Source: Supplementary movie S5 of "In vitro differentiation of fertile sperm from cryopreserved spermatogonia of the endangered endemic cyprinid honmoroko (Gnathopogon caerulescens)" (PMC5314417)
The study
The authors culture testicular cells of this small fish, endemic to Lake Biwa in Japan, and compare sperm obtained from culture with sperm formed in the animal.

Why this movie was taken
It shows the sperm formed in the animal (label "In vivo sperm"), the reference for a companion movie of sperm from culture. Sperm was squeezed from an artificially matured adult male and filmed soon after collection. According to the methods, squeezed sperm was diluted in culture medium, 10 µl was placed in a glass chamber about 150 µm deep, and 100 µl deionised water was added. Single panel, transmitted light on an inverted microscope at ×100, with no fluorescent marker described. The printed clock gives time from the addition of water, 00:00 to 01:05 (read as min:s); 491 frames, so about 0.13 s apart if evenly spaced. Scale bar 200 µm. It is unclear whether the first frames precede the water.

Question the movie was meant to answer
How do sperm taken from the fish behave after water is added, and does this change over the recording?

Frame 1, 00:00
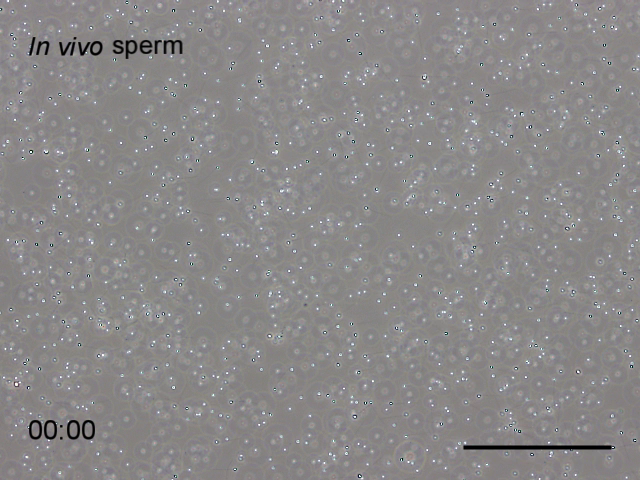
These are mature spermatozoa of honmoroko, a fish that fertilises its eggs externally in fresh water. Each compact point is probably a sperm head, a nearly spherical packet of condensed DNA; in cyprinids generally, a short midpiece with a few mitochondria and one long flagellum sit behind it, too thin to follow reliably at this magnification. In carp and related fishes, sperm stay quiescent in the testis and seminal plasma, at roughly 300 mOsm/kg. Spawning into fresh water drops the osmolality abruptly; potassium leaves the cell, the membrane hyperpolarises, calcium enters, and the axonemal dyneins begin to beat. Swimming then burns stored ATP faster than the mitochondria replace it, while water swells the cell, so motility typically lasts only tens of seconds to a few minutes. Adding about ten volumes of water imitates that release and tests whether the sperm start swimming and how long they last.

At clock zero, the sperm are abundant and mostly separate, and they are spread through the chamber's depth, since sharp heads lie among blurred, ringed ones. The heads appear as compact points without motion streaks, which fits quiescence, but a short exposure would also freeze swimmers. One frame therefore cannot show whether activation has begun, or whether the water has arrived.

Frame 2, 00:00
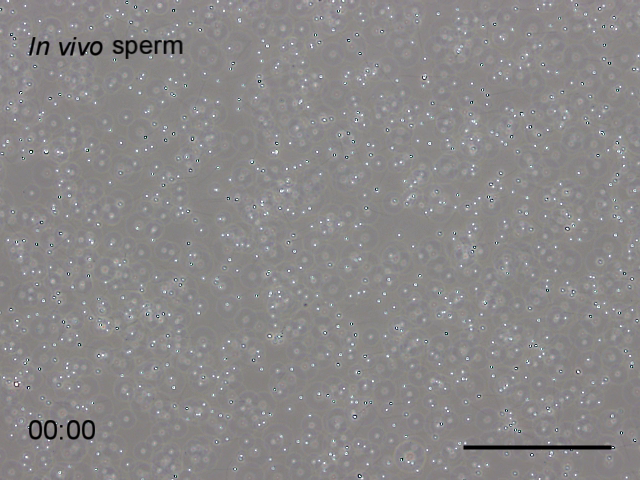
The sperm are still quiescent: almost every head that can be matched between the two moments holds its place and its spacing from its neighbours. This favours the resting reading of the first note over swimmers frozen by a short exposure. Activated carp sperm typically swim at roughly 100 to 200 µm/s, so even one frame interval of about 0.14 s would carry a head several of its own diameters.

The sperm also show no shared drift, so no strong flow is crossing the field. Probably the diluting water has not yet reached these cells, and medium close to their own osmolality keeps the axonemes switched off. A short delay between hypotonic shock and beating is possible too, and so far immobile cells that cannot respond would look the same. The clock has not advanced a full second, and weak flagellar twitching would be hard to see here, so only later movement can separate these.

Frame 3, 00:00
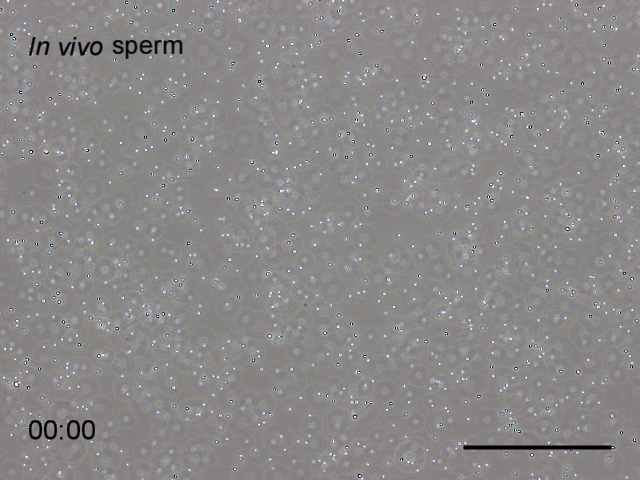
The sperm remain quiescent, and this holds through the depth of the chamber: both the sharp heads and the blurred, ringed ones above or below focus keep their positions and their spacing from neighbours. No head that can be matched is displaced by anything like a swimming step, and no patch of cells has started ahead of the rest.

This uniformity suggests that all the cells in view still share the same inhibiting surroundings, probably medium near their own osmolality and potassium level. If dilution had begun at one side or in one layer, the sperm there should have started first. The lack of shared drift also gives no sign of incoming water, although a lag between osmotic shock and dynein activity remains possible. The clock still reads zero, so the stillness says nothing yet about whether these sperm can swim.

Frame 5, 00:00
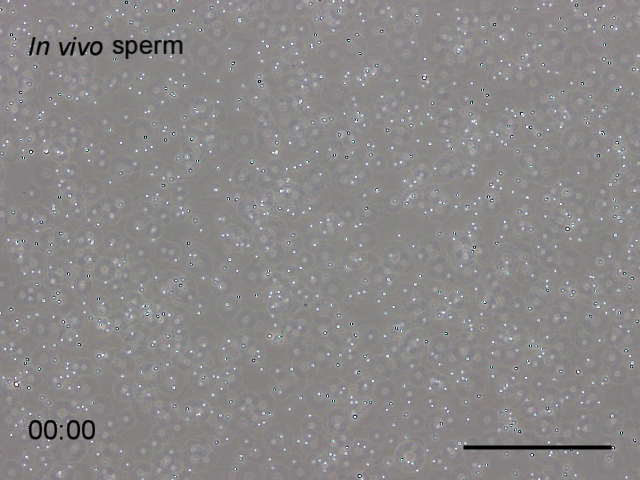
The sperm are still quiescent, with no sign of activation anywhere in the field. Individual heads, pairs and small groups keep the same arrangement, both in focus and out of focus. A few heads look slightly brighter or darker, but they stay in place, so this is no evidence of swimming; a small tilt or change in focus would be enough to explain it.

The continued stillness fits axonemes held inactive by a medium close to the sperm's own osmolality, but it does not show that water is absent, because a hypotonic signal may need a moment to reach the dyneins. With the clock still at zero, this remains a resting baseline rather than a failed response.

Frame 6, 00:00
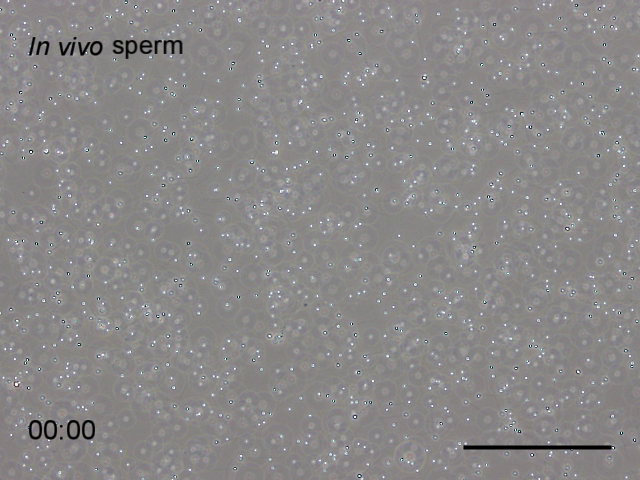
The sperm have still not activated. Even in the part of the field that differs most between the two moments, the heads match one to one, and pairs and small clusters keep their spacing. The blurred heads above and below focus are just as still, so no layer of the chamber has begun to respond before another.

The flagella are therefore driving no measurable progress. The likeliest reason is still that the surrounding medium remains close to the cells' own osmolality, so the axonemal dyneins stay off. The lack of shared drift also suggests that no water is mixing through this region yet. Cells that cannot respond would look the same, and so would a very short lag after dilution. With the clock still at zero, this extends the resting baseline and says nothing yet about how well these sperm can swim.

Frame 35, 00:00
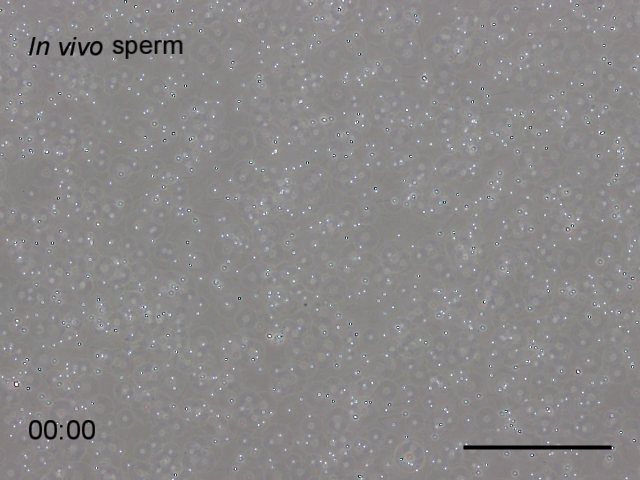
The sperm are still quiescent: heads that can be matched keep their places and their spacing, including pairs and small clusters, so the flagella are producing no measurable progress. Many heads, and especially the blurred ones above and below focus, turn fainter together in a single step at the end of the interval. This does not look like cells bursting, sinking or swimming away, because the loss of contrast spreads over the whole field at once while the remaining pattern stays put.

An imaging or video-encoding change could explain the fading, as could a disturbed liquid surface if water is just being added, but this frame cannot distinguish them. If it is the water, the sperm should soon be displaced by flow, and hypotonic shock should then switch on their dyneins. Neither has visibly happened, so this is still the resting baseline.

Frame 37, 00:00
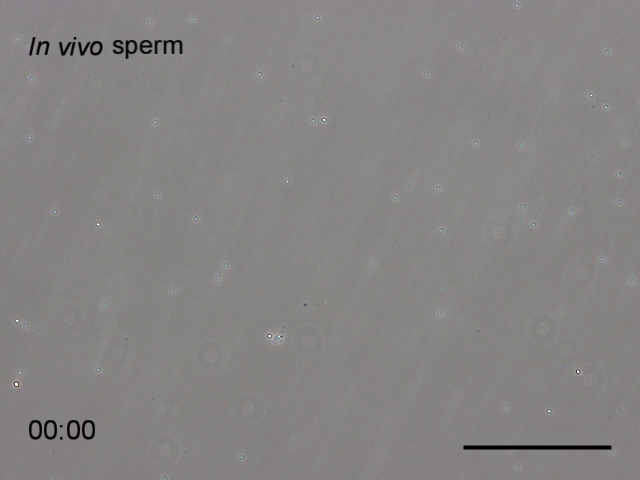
The water has now reached these sperm, and its flow has carried most of them out of view before any swimming can be seen. The crowded field empties to a few dozen sharp heads, while faint parallel streaks cross it obliquely, probably unattached sperm smeared by fast flow. A shared direction points to bulk transport rather than flagellar propulsion, which would send cells along many different paths. A fine oblique line crosses the field early in the flow and then disappears, probably a refractive boundary between medium and water.

Most remaining heads keep their places despite the current, including several pairs and a small cluster present before it, so they are probably stuck to the glass. They are a poor sample for judging motility. The earlier frames therefore most likely showed sperm before dilution, which supports the resting baseline. Hypotonic activation may be starting now, but flow hides it; swimming can be judged once the current slows.

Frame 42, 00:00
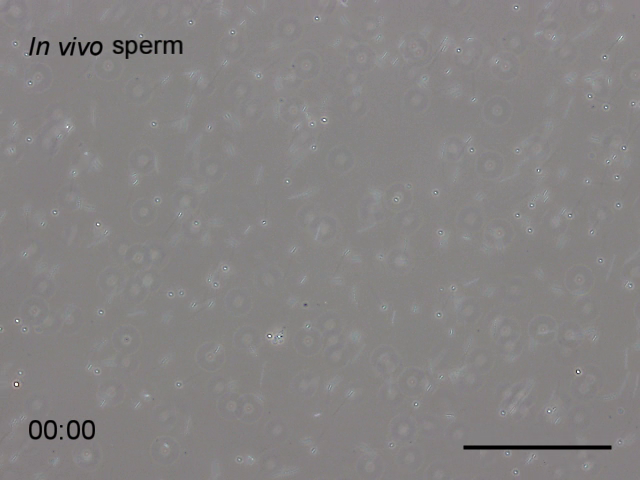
The sperm now appear to be switching on: as the water current slows, motion in many directions emerges from what had been shared transport. The long parallel streaks shorten over successive moments, and by the end short streaks point obliquely, sideways and lengthwise, even among close neighbours. Slowing eddies could turn some streaks, but not easily neighbouring cells at different angles, so many sperm are probably propelling themselves within about a second of the water's arrival. That fits the fast hypotonic switch known in carp, in which membrane hyperpolarisation and calcium entry start the dyneins.

Sperm become visible throughout the field as the streaks shorten, so fast flow had smeared many of them beyond detection. Even so, only about a hundred heads look sharp, against roughly 700 before the water, so most have been carried off, moved to other depths or are still smeared by motion. Several heads that stayed put shift a few micrometres as the flow slows, then nearly stop, like cells tethered to the glass recoiling from drag. They remain a poor sample for judging motility.

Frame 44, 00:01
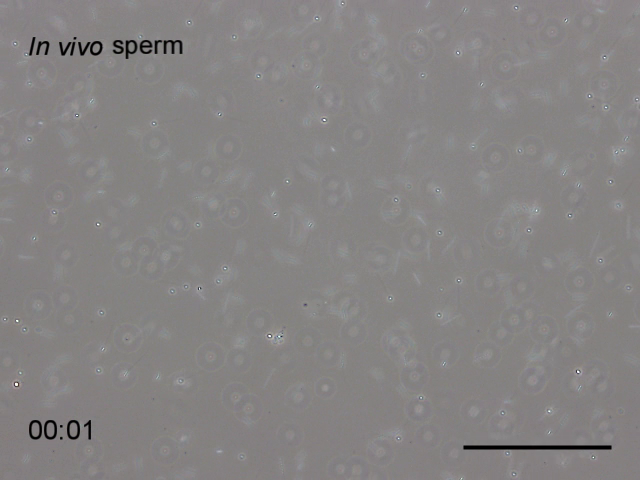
Many sperm are now clearly swimming under their own power, although the current has slowed without stopping. Many sharp heads hold their places or creep, as expected of cells on the glass, but other passive heads, including ringed ones farther from focus, still slide roughly 10 to 16 µm per frame along one shared oblique path, about 70 to 110 µm/s. Around them, other sperm draw streaks of roughly 20 to 30 µm at many angles, including across that path, which drift alone cannot produce. This supports the earlier reading that activation follows hypotonic shock within about a second. A frame lasts at most 0.14 s, so such streaks imply movement of at least about 140 to 200 µm/s, part of which may be drift.

Not every sperm is swimming. Several heads hold their places, and some slow drifters trail a thin, fairly straight line a few tens of micrometres long, probably a flagellum that is not beating strongly. These cells could be late responders, damaged or unable to activate, so earlier I probably leaned too heavily on attachment to glass to explain the still heads.

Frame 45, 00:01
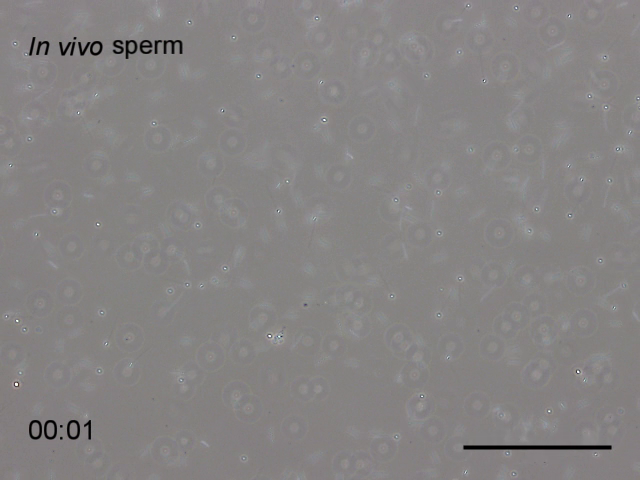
Many sperm keep swimming vigorously while another group stays passive, so the response to dilution is clearly mixed. Streaks again lie at many angles, even between close neighbours, and almost none keeps its place between the two moments. Their dyneins are probably still running on the ATP stored before release, with no sign yet of exhaustion.

The passive cells again gauge the leftover current. Many sharp heads hold still or shift by only a few micrometres, whereas several ringed, out-of-focus heads slide about 10 µm together along the same oblique path. Other ringed heads barely move, so the flow differs with depth, as expected when fluid drags near glass.

Some sharp heads carry a thin, nearly straight line, probably a flagellum with little or no beat. Whether these cells are late or unable to activate cannot be told yet.

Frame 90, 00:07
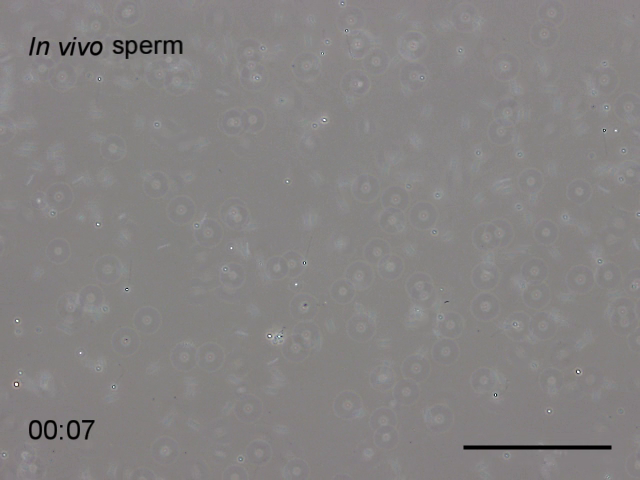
About six seconds after the water arrived, a large group of sperm is still swimming vigorously, so stored ATP is probably still supplying their dyneins. Streaks at many angles still appear throughout the field and turn up in new places from one moment to the next, with no clear sign of slowing.

The current has now essentially stopped: most ringed heads and many sharp ones hold their places, so the remaining movement is propulsion. This makes the passive group more telling. Carp sperm typically activate almost at once, so cells still motionless now are less likely to be merely late; some may be immature, damaged or stuck. Several sharp heads again trail a thin, nearly straight line, probably a flagellum with little or no beat.

Fewer sharp heads remain, although some fixed ones stay in focus. Many seen earlier were therefore probably carried away, changed depth or began swimming; individual fates cannot be traced across this gap.

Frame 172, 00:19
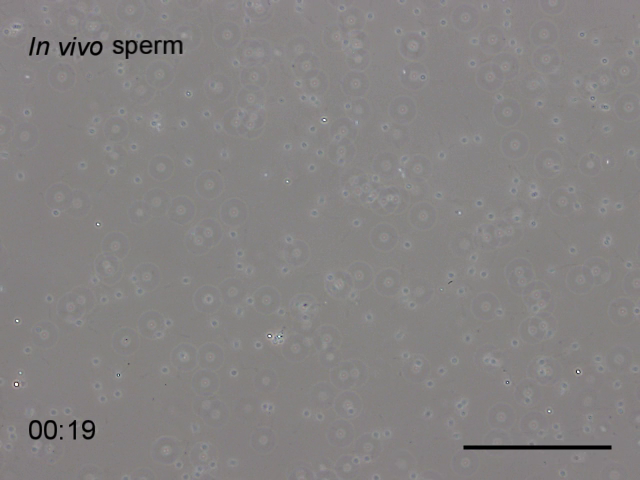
Most sperm are still moving at 19 seconds but have slowed markedly: the long streaks of 00:07 have mostly given way to compact heads. Followed swimmers fall from roughly 200 µm/s near 00:09 to about 115 µm/s by 00:16 and about 65 µm/s around 00:19, in different directions, so this is slower swimming rather than arrest. Falling ATP in the flagellum is the likely cause, since in carp sperm dynein-driven beating slows within tens of seconds as ATP is used faster than it is replaced; osmotic swelling may add to it.

Far more heads now lie near the sharp plane. Cells fixed to the glass kept their focus, so the sperm themselves probably gathered close to that wall, as swimming sperm of other species do at surfaces. Drag there could contribute, but much of the slowing came before most of them arrived. Many ringed heads hold their places, some since 00:07, and probably rest at or near the opposite glass.

A few nearly motionless sperm also show the flagellum changing. In one, its end becomes a dark knob by about 00:10, and the distance from head to knob shrinks from about 24 to 17 µm. In another a knob forms at the tip of a flagellum about 37 µm long with little shortening. A tip coiling up as water swells the cell would explain both, though tilting of the flagellum is possible.

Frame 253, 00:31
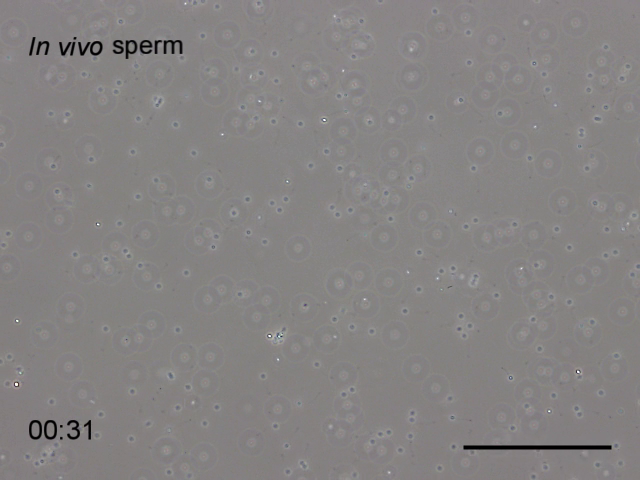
The sperm have slowed further but most of those near the sharp plane are still swimming, about half a minute after dilution. Their heads now look compact and crisp, with fewer of the short smears still seen at 00:19. Individual heads can be followed on smooth paths, typically advancing 2 to 5 µm per frame, or about 14 to 35 µm/s. The median is about 22 µm/s, down from about 30 µm/s at 00:25, and roughly one in six of the followed heads barely moves. Close neighbours converge, pass or separate, which rules out residual current as the cause. Many paths curve gently, some one way and some the other, probably because the flagellum beats unevenly near the glass. Slower, weaker beating fits falling flagellar ATP, probably with osmotic swelling adding to it, although drag near the glass could contribute.

The ringed, out-of-focus heads form a largely stationary population that has grown since 00:19, from about 60 to 80 counted. Many have kept their places, but some have disappeared and others now rest at new sites, so this group is not simply made up of sperm that never activated. The newcomers may be swimmers that reached the opposite wall and stopped or stuck there.

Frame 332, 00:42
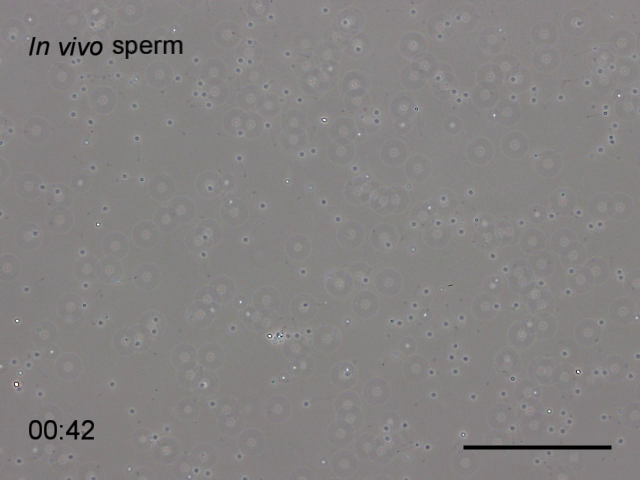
Forty-two seconds after dilution, sperm are still swimming, but most have slowed further and the population covers a wide range of activity. Among heads followed near the sharp plane the median speed is about 8 µm/s, down from about 22 µm/s at 00:31. Only the fastest few advance 4 to 6 µm per frame (roughly 30 to 40 µm/s), many creep about 1 to 2 µm, and almost a quarter hold nearly still. They take different paths, so current cannot explain the spread. The decline is therefore general, with a small minority lagging behind it. Individual sperm probably differ in remaining ATP, mitochondrial supply, osmotic damage or contact with the glass.

Some motionless sharp heads trail a thin, straight flagellum, as expected where beating has nearly stopped. Several flagella end in a dark knob, consistent with the coiling tips suggested by 00:19.

Many ringed heads keep their places, while some have vanished and others rest at new sites. This again shows exchange within that group, probably swimmers stopping at or leaving the opposite glass.

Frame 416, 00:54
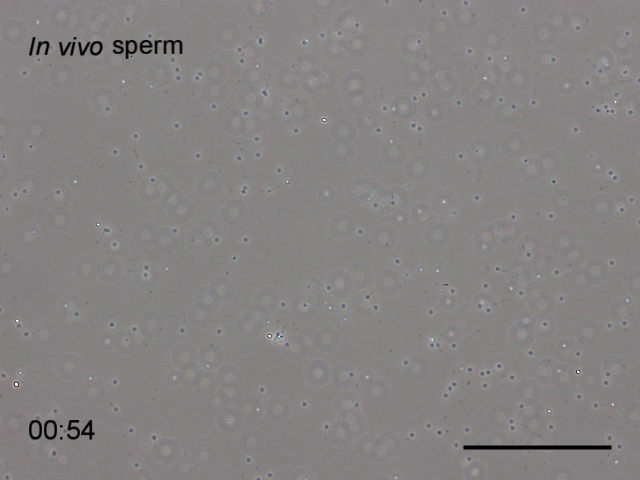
Most sperm near the sharp plane have now nearly stopped, 54 seconds after dilution. Many heads hold still or creep by no more than about 1 µm per frame, under about 7 µm/s, and the median is about 3 µm/s. A small minority cover 2 to 3 µm per frame (roughly 15 to 20 µm/s), and isolated cells still reach 30 µm/s or more.

Single sperm followed through the slowing lose speed along their own paths, so this is fading propulsion rather than fast cells leaving and passive ones replacing them. Falling flagellar ATP is probably the main cause: in carp the ATP reserve is 2.5 to 5 times lower after the motility period (reviewed in PMC11618158). Osmotic damage and contact with the glass may contribute.

Several thin flagella lie nearly straight and end in a tiny dark knob. In one cell followed since the first half-minute the head-to-knob distance is now only about 14 µm. This fits a tip that swelling has coiled, but the magnification is too low to resolve the coil. Heads remain plentiful, so there is no sign of mass lysis.

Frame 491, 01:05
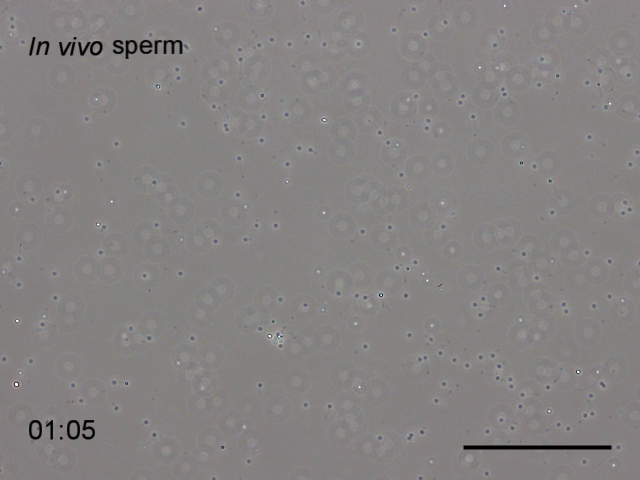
Just over a minute after dilution, the sperm are almost immobile, with rare exceptions. Most sharp heads now hold their places or creep by less than 1 µm per frame, with a median of about 2 µm/s. The slow heads share no common drift, so what remains is weak individual movement or jitter rather than current. At least two cells near the sharp plane still swim at about 30 µm/s or more, one on a clearly curved path, so a few sperm keep enough power to beat when nearly all others have run down. Low ATP at the dyneins remains the likely main cause of the arrest.

Several flagella still end in a dark knob, one about 25 µm behind its head and others closer. Cyprinid flagella are typically around 40 to 50 µm long, so this supports a swollen, coiled tip that shortens the working flagellum, though part could simply be out of focus.

Heads remain abundant, so motility ends without mass lysis. Fertilisation would depend on reaching an egg within this brief swimming period; whether these cells are dead or merely exhausted cannot be told here.

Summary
Cyprinid sperm are typically held quiescent by the osmolality and potassium of seminal fluid. Fresh water releases this block, and dyneins beat the flagellum on stored ATP. Here the sperm stayed still for 35 frames while the clock read 00:00. The clock then steps every 7 frames, which puts time zero at the frame where the water sweeps in; the earlier frames are about 5 s of true resting baseline, and the frame interval is 0.143 s.

By 00:01 many sperm were swimming in independent directions, although the current kept pushing passive cells along for a few more seconds. Followed swimmers held about 200 µm/s until roughly 00:10, then fell to about 115 µm/s by 00:16 and 65 µm/s around 00:19. Heads near the sharp plane had median speeds of about 30 µm/s at 00:25, 22 at 00:31, 8 at 00:42, 3 at 00:54 and 2 at the end. Individual cells slowed along their own paths: of 113 swimmers followed for at least 10 s, 110 ended slower than they began. Declining ATP is the likely main cause, with osmotic damage and glass contact possible contributors; neither ATP nor calcium was measured.

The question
Sperm from the fish begin swimming within about a second of the water's arrival, then slow and nearly stop within about a minute. The movie answers this clearly in outline. The 00:00 frames show rest, 00:01 and 00:07 show propulsion independent of flow, 00:19 to 00:42 show progressive slowing, and 00:54 to 01:05 show near arrest, with at least two cells still swimming at about 30 µm/s. In the kymograph, brief steep traces give way to broad, slanted ones and finally horizontal ones.

It answers only partly in quantity: initial flow hides the exact onset, many cells left view or changed depth, and speeds come from the cells that could be followed, so the motile fraction of the whole sample is unknown. One recording cannot show the cause of arrest or a difference from cultured sperm.

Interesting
1. Flagella that start as plain straight lines gain a dark knob at the tip from about 00:10. In one nearly motionless cell the head-to-knob distance shrinks from about 24 µm to 17 µm by 00:19 and 14 µm by 00:54; another keeps its length of about 37 µm while the knob forms. Hypotonic swelling may coil the tip progressively and shorten the working flagellum while the sperm are still swimming, so it could contribute to the slowing. Moderate confidence in the knob, lower in coiling, since tilt or defocus could shorten a flagellum. High-magnification imaging across graded osmolalities would test this.

2. Sperm initially spread through the depth later form a near-focus group and ringed heads of mostly similar ring size. They probably gathered at the two glass walls, where surface drag could add to the slowing. However, speed had already about halved by 00:16, before most heads reached the sharp plane, so drag is unlikely to be the main cause. Moderate confidence; depth scans, different chamber depths and non-stick coatings would test this.

3. Near-focus heads are dark-centred from the time they can first be resolved, about 00:17, and their contrast then deepens about threefold by 01:05. Less motion smear as they slow, or a few micrometres of change in depth, could explain this; water uptake changing their refractive index is another possibility. Low confidence in swelling; quantitative phase imaging with a membrane-integrity dye, followed by return to isotonic medium, could separate swelling, death and reversible exhaustion.

